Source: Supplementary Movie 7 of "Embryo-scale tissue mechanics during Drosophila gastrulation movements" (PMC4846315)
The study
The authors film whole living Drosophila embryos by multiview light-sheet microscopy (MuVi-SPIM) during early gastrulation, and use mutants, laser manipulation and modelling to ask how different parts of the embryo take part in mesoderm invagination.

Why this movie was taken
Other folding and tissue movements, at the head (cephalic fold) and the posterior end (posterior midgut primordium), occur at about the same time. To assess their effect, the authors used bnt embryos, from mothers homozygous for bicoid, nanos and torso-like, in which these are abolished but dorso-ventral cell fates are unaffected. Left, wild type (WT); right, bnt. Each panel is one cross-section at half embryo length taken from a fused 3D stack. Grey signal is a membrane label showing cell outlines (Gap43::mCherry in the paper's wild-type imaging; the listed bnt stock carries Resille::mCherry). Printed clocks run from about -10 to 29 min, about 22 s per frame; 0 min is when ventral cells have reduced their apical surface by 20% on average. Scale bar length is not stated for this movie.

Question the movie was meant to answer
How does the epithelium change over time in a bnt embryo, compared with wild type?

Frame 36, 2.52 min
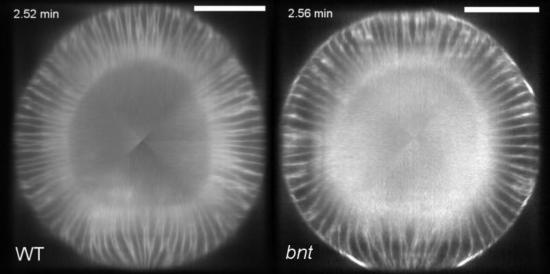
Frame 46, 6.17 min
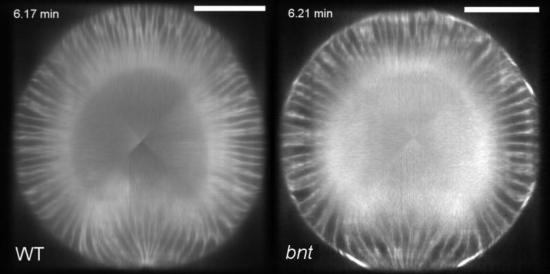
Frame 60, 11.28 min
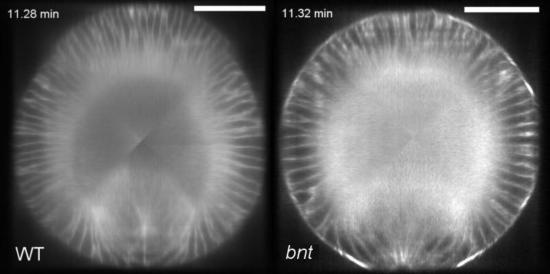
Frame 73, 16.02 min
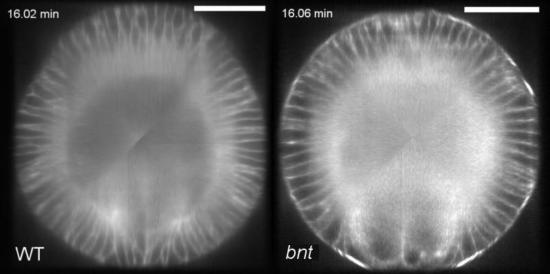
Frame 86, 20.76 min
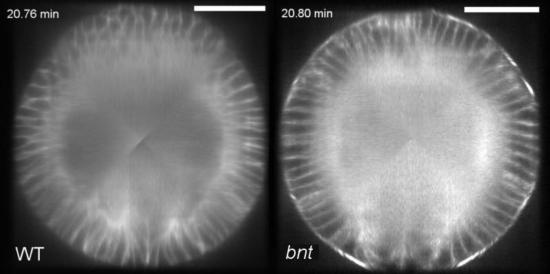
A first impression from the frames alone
Bnt mesoderm stays in a prolonged constricted-but-not-sinking state, then folds at an ordinary pace. Seen: the clocks are aligned on apical area loss and both embryos form a ventral fan by about 6 min. Wild-type apices start sinking at about 7-8.5 min. bnt apices keep gathering at the surface until about 13 min (frame 65), are clearly inward by about 14 min (frame 68), and form a midline furrow line by 15-16 min. The delay of about 4-5 min therefore lies in the transition from constriction to internalization. Inference: head and posterior folds, or the axial tension they set, may lower the threshold at which constriction tips into folding, without being required for folding. Genotype, label stock, slower development or a single slow embryo are alternatives.

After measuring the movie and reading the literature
Mutant fly embryos fold their mesoderm late
In fly embryos that cannot make the head and tail folds, the belly furrow sinks about 3-5 minutes late, which the source paper already states and plots; in the one mutant embryo filmed here, gathering of the membranes at the midline already looks late too.

During gastrulation the fly embryo's ventral cells shrink their outer faces, gather into a fan, and sink inward as the mesoderm. The movie compares one normal embryo with one bnt embryo, which lacks the head fold and the posterior midgut movement. The first reader saw bnt sink 4-5 minutes late and placed the delay between constriction and sinking.

What cannot be tested comes first. The cause is out of reach: bnt removes axial patterning together with both folds, the labels differ, and there is no second bnt movie. I also could not measure apical width, because my trackers lost the wild-type membranes.

The delay itself is seen. The furrow apex passes 10 µm at 8.0 min in wild type and 11.6 min in bnt. Under nine analysis settings bnt was later in all nine, by medians of 3.3 to 4.7 min depending on depth. Wild-type timing agrees with the Movie 4 track and Fig. 1. A sna twi embryo showed no furrow by eye.

Two details need correcting. The bnt apex does not stay at the surface until 13 min: a notch is visible from about 11 min, against about 5.5 min in wild type. And the lateness is not confined to the transition. Membrane brightness at the midline surface peaks at about 4.0 min in wild type and 8.7 min in bnt, later in 81 of 81 settings, and the following half-fall comes 1.8 min later in both. A stricter notch criterion was unstable and I dropped it. This is one section of one embryo and depends on the label. The paper's mean apical areas, which overlap wild type but end near 6 min, point the other way; narrowing along one axis and loss of area can differ. The claim of an ordinary folding pace is not established, since two measures disagree.

The source paper reports the finding outright. Phase 1 is normal, internalisation and ectoderm movement are delayed, constriction alone does not trigger them on time, and the cephalic fold and midgut are suggested to contribute to timing; it cites this movie. Three of three plotted bnt depth curves run late, which argues against a single slow embryo. Later work cites this delay, and damage to the lateral ectoderm gives a longer pause.

The verdict is ordinary: already published, with its interpretation. The only residue is whether midline gathering is itself slow in bnt, which one embryo cannot settle.

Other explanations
(a) Midline gathering itself slower in bnt, gathering-to-sinking interval normal. For: peak lag 4.4 min and equal peak-to-fall interval, 1.8 min in both; wider fan. Against: overlapping mean apical area; the proxy depends on label; 1 embryo, 1 section. About 0.3; can coexist with the best explanation.
(b) Loss of axial patterning alters tissue mechanics independently of the folds (cell intercalation is abolished in bnt). Not excluded; 0.35.
(c) Label or stock background (Resille vs Gap43): may bias brightness, less so a visible notch; 0.1.
(d) One slow embryo: three bnt curves are plotted late; 0.05.
(e) Clock alignment: bnt aligned on 20% area loss and cell length, and the bnt cell-length markers fall within the WT range; 0.05.
(f) Flattened ventral surface in this bnt embryo between two bright bars resisting indentation: this embryo only, untested; 0.05.
These are not mutually exclusive.

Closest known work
Nearest: PMC4846315 (source; opened): same finding, same movie, same explanation offered. Nothing of the core claim is left as new. 
PMC9081377 (opened): laser disruption of lateral ectoderm gives a long pause between constriction and invagination; time from 45% constriction to 7 µm depth rises from 4.7 (N=3) to 22.9 min (N=5); constriction rate halves, yet slowing constriction by zip RNAi gives no pause. Same kind of delay, different perturbation; it names cephalic furrow and posterior midgut as possible sources of compression. 
PMC8896829 (opened): mesoderm bistability; cites the bnt delay of Rauzi et al. 
PMC9187723 (opened): AP tension anchored at polar caps drives furrowing; my term search returned no bnt passage. 
PMC12527948 (opened): cephalic furrow mechanics; the matched passage concerned staging. 
PMC12527943 and PMC11586522: search results only, not opened. 
Left over: only the suggestion, from one embryo, that midline gathering is late too.

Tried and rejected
Cross-correlation tracking of apical membranes lost the WT lines after about 0 min; its width ratios are not used. Single-line tracker merged WT lines; not used. First depth trace had a wrong bnt surface baseline (255 instead of 270); replaced by checks. Raw brightest-pixel depth jumps to other structures after about 12.7 min in WT; used only for the peak and a short upstroke. Notch time as ratio below 1 proved unstable (68 of 72 positive); dropped in favour of the half-fall and the visible notch. No quantitative furrow measure was obtained for sna twi; viewing only. No frame splice explains the lag.

